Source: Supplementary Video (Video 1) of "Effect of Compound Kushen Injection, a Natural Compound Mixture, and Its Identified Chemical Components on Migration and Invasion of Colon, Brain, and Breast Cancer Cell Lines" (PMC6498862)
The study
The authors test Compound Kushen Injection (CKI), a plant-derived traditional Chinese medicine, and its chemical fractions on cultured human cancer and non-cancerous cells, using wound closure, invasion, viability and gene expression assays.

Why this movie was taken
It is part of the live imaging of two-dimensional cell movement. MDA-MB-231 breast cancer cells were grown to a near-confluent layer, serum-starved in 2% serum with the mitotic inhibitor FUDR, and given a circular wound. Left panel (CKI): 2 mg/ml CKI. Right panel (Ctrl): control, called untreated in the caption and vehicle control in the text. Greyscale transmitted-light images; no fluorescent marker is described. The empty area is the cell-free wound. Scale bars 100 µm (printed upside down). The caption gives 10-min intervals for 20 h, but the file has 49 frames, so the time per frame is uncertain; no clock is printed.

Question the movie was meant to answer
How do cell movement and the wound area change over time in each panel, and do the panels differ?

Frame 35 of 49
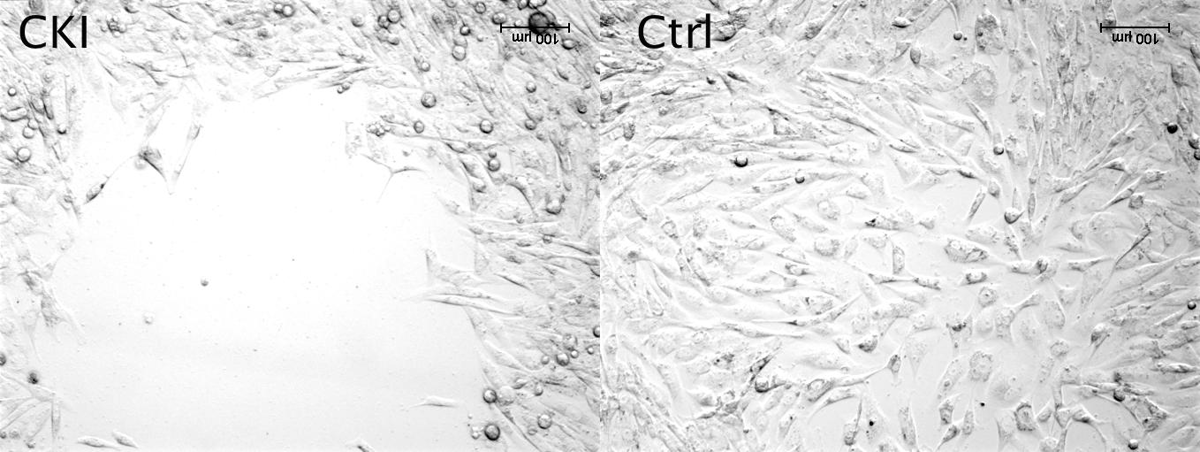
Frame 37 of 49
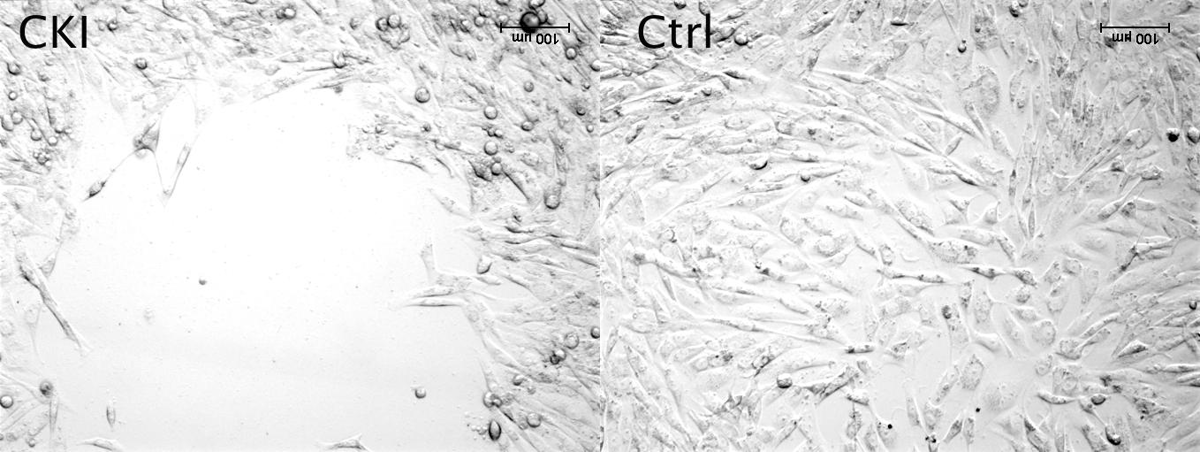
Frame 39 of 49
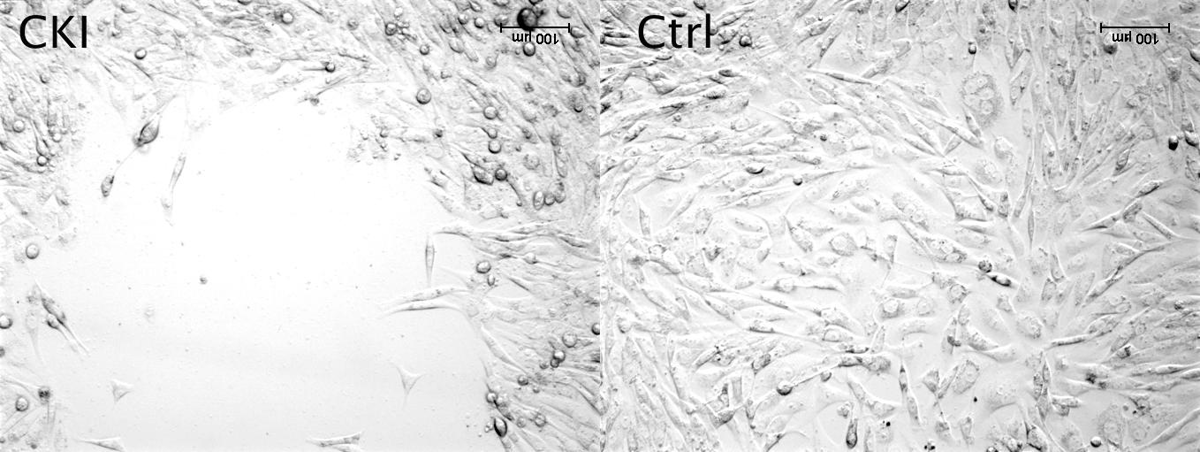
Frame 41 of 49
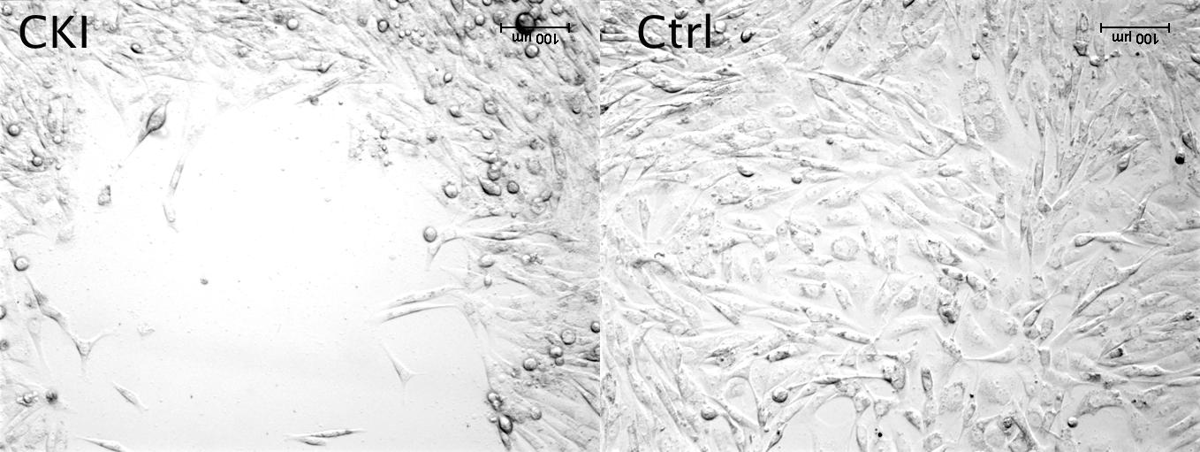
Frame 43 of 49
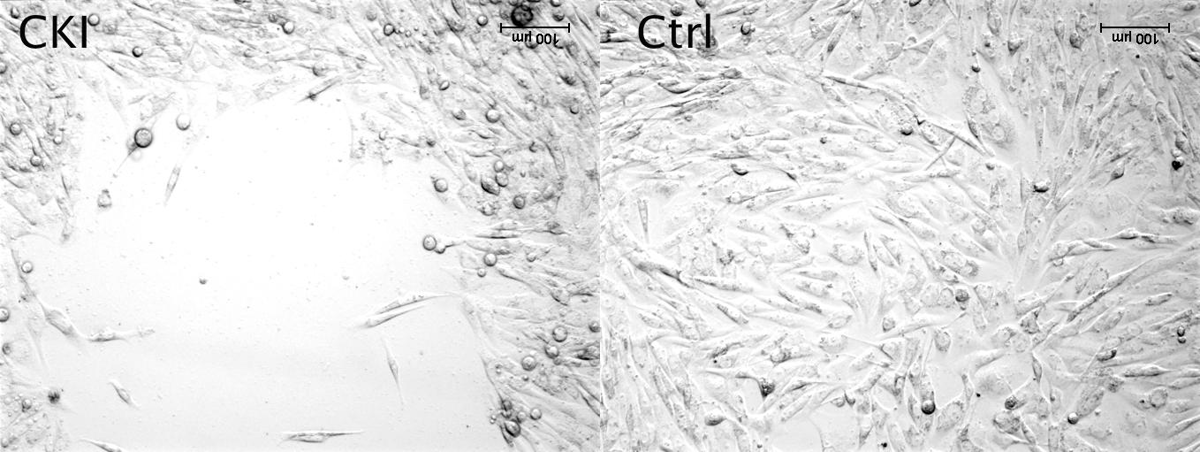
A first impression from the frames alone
One rounded CKI cell appears to become three bodies: possible tripolar division. Seen: a cell is a smooth sphere in frames 35-37, becomes irregular and lobed by 38, and three oval bodies lie side by side at that site in 39. The group then compacts and flattens over 40-42. Note 11 called a similar upper-right event a possible two-body division and did not mention three bodies. Known: breast cancer lines of this kind often carry extra centrosomes, and thymidylate starvation causes replication stress; both favour multipolar or failed divisions. Inference: this may be a tripolar division, perhaps with partial re-fusion. A neighbouring sphere drifting into the group would look the same, because other round cells are close by.

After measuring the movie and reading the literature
Three-body cluster is not shown three-way division
A rounded drug-treated breast cancer cell gives way to a row of three bodies, but at least one of them cannot be traced back to that cell, so an ordinary two-way division with a neighbour alongside is somewhat more likely than a three-way division, and the movie cannot decide.

The limits come first. This is one event in one panel of one movie, with no DNA or spindle marker, so whether one cell made three nucleated daughters cannot be tested. The images make the claim unproven rather than wrong.

What is seen. In the CKI panel a smooth sphere about 22 µm across sits at (552,201) in frames 36-37. In frame 38 it is replaced by two irregular, blebby lobes, and in frame 39 three rimmed bodies stand side by side. Their rims are well above background variation; drift and repeated frames do not explain them. By frame 40 two are round, and by 42-43 two flattened cells remain visible.

What is not shown is that all three came from the sphere. The two lobes of frame 38 match the middle and right bodies of 39. The ground under the left body has no dark pixels in 4 of 4 frames 35-38, then 58 in frame 39. A separate rounded oval cell, which bulged up at (523,225) in frame 38, is gone in 39, and its rough volume matches the left body's. The left body in frame 40 equals 76% of the mother, large for one daughter of three. An ordinary two-way division with a neighbour joining the row is therefore my leading reading, at about 0.42.

Several measurements speak against it. The neighbour would have to move 43 µm in one frame; among 130 linked pairs of round bodies, the largest jumps that look genuine are 34 and 36 µm. Another round body is seen for just one frame, so the oval may simply have flattened or left view, and a flat strip remains at its site. The middle and right bodies make up only 67% of the mother's volume, while all three make 124%. Tripolar division thus stays at about 0.25, with a two-way division plus an old neighbour's tail at 0.18 and a blebbing or dying cell at 0.15.

The paper's text that was read, Figs 2, 3, 4 and 7, Supplementary Image 5 and Supplementary Tables 2 and 3 report migration, invasion methods, viability, apoptosis, genes and actin, and none scores divisions. The nearest known work that I opened shows three-daughter divisions with re-fusion in confined HeLa cells; MDA-MB-231 already has a record of extra centrosomes. Any cause, CKI or FUDR, is untested. Faster imaging with a nuclear marker would settle it.

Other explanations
(1) Tripolar division, perhaps with partial re-fusion: about 0.25. For: three rimmed bodies one frame after the blebbing stage; total volume 124% of the mother is nearer to conserved than 67%; no large jump needed. Against: two lobes, not three, in 38; left site empty in 38; left body 76% of the mother in 40 (unless re-fused). (2) Two-way division giving left + middle, the right body being the tail or a bleb of the long cell whose tip is near (562,184) in 36-37: about 0.18. For: the flat pair in 42-44 lies at the left and middle positions; right body no longer round in 40. Against: left site empty in 38, when the second lobe is on the right. (3) Blebbing, perhaps dying, cell with fragments: about 0.15. For: strong blebbing in 38 and similar blebbing in the cell of a check row E (frame 41); annexin V rises under CKI. Against: two flat cells remain by 42-44, and a larger cell blebs for one frame before showing separate round bodies (frames 45-47).

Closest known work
Nearest: PMC3382600 (passages opened): confined HeLa cells make three or more daughters and some re-fuse, the same kind of event as the first reader's reading; differs in cell line, in confinement and in being followed clearly. PMC6721694 (passages opened): heat stress gives multipolar divisions and cell fusion in MGC-803 and MCF-7. PMC12121739 (passages opened): MDA-MB-231 has supernumerary centrosomes about 35% of the time, and multipolar spindles rise on Myo10 or HSET knockdown; same line, no CKI. PMC13325660 (passages opened): spontaneous multipolar mitosis at about 1-2% in MCF10A. PMC6345000 (passages opened): CKI alters cell-cycle fractions and raises DNA breaks; no multipolar scoring in the passages read. PMC2289843 (search result only): cancer cells dividing in three or more directions. What would be left as new is only the CKI plus FUDR setting, which one unmarked event cannot establish.

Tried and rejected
Drift, repeated frames and noise as causes: rejected. Checks gave blank pictures because colour frames were not reduced to grey; redone in a check. The ring detector found the sphere (36-37), the oval (38) and the middle body (39) but missed the left and right bodies, so it was not used to count bodies. Jump test came out against the neighbour reading, and so did the one-frame body near (529,245); the leading probability was lowered from 0.55 to 0.42 and the verdict changed from 'not supported' to 'cannot tell'. That the sphere itself hopped to (523,225) in 38 and back was considered and set aside: it needs about 54 µm each way. Volumes are by-eye ellipsoids. Control panel viewed in six late frames with no clear three-body event noticed; not a count, so no treatment comparison is claimed. Frame interval unresolved: 10 min by caption, about 25 min if 49 frames span 20 h.

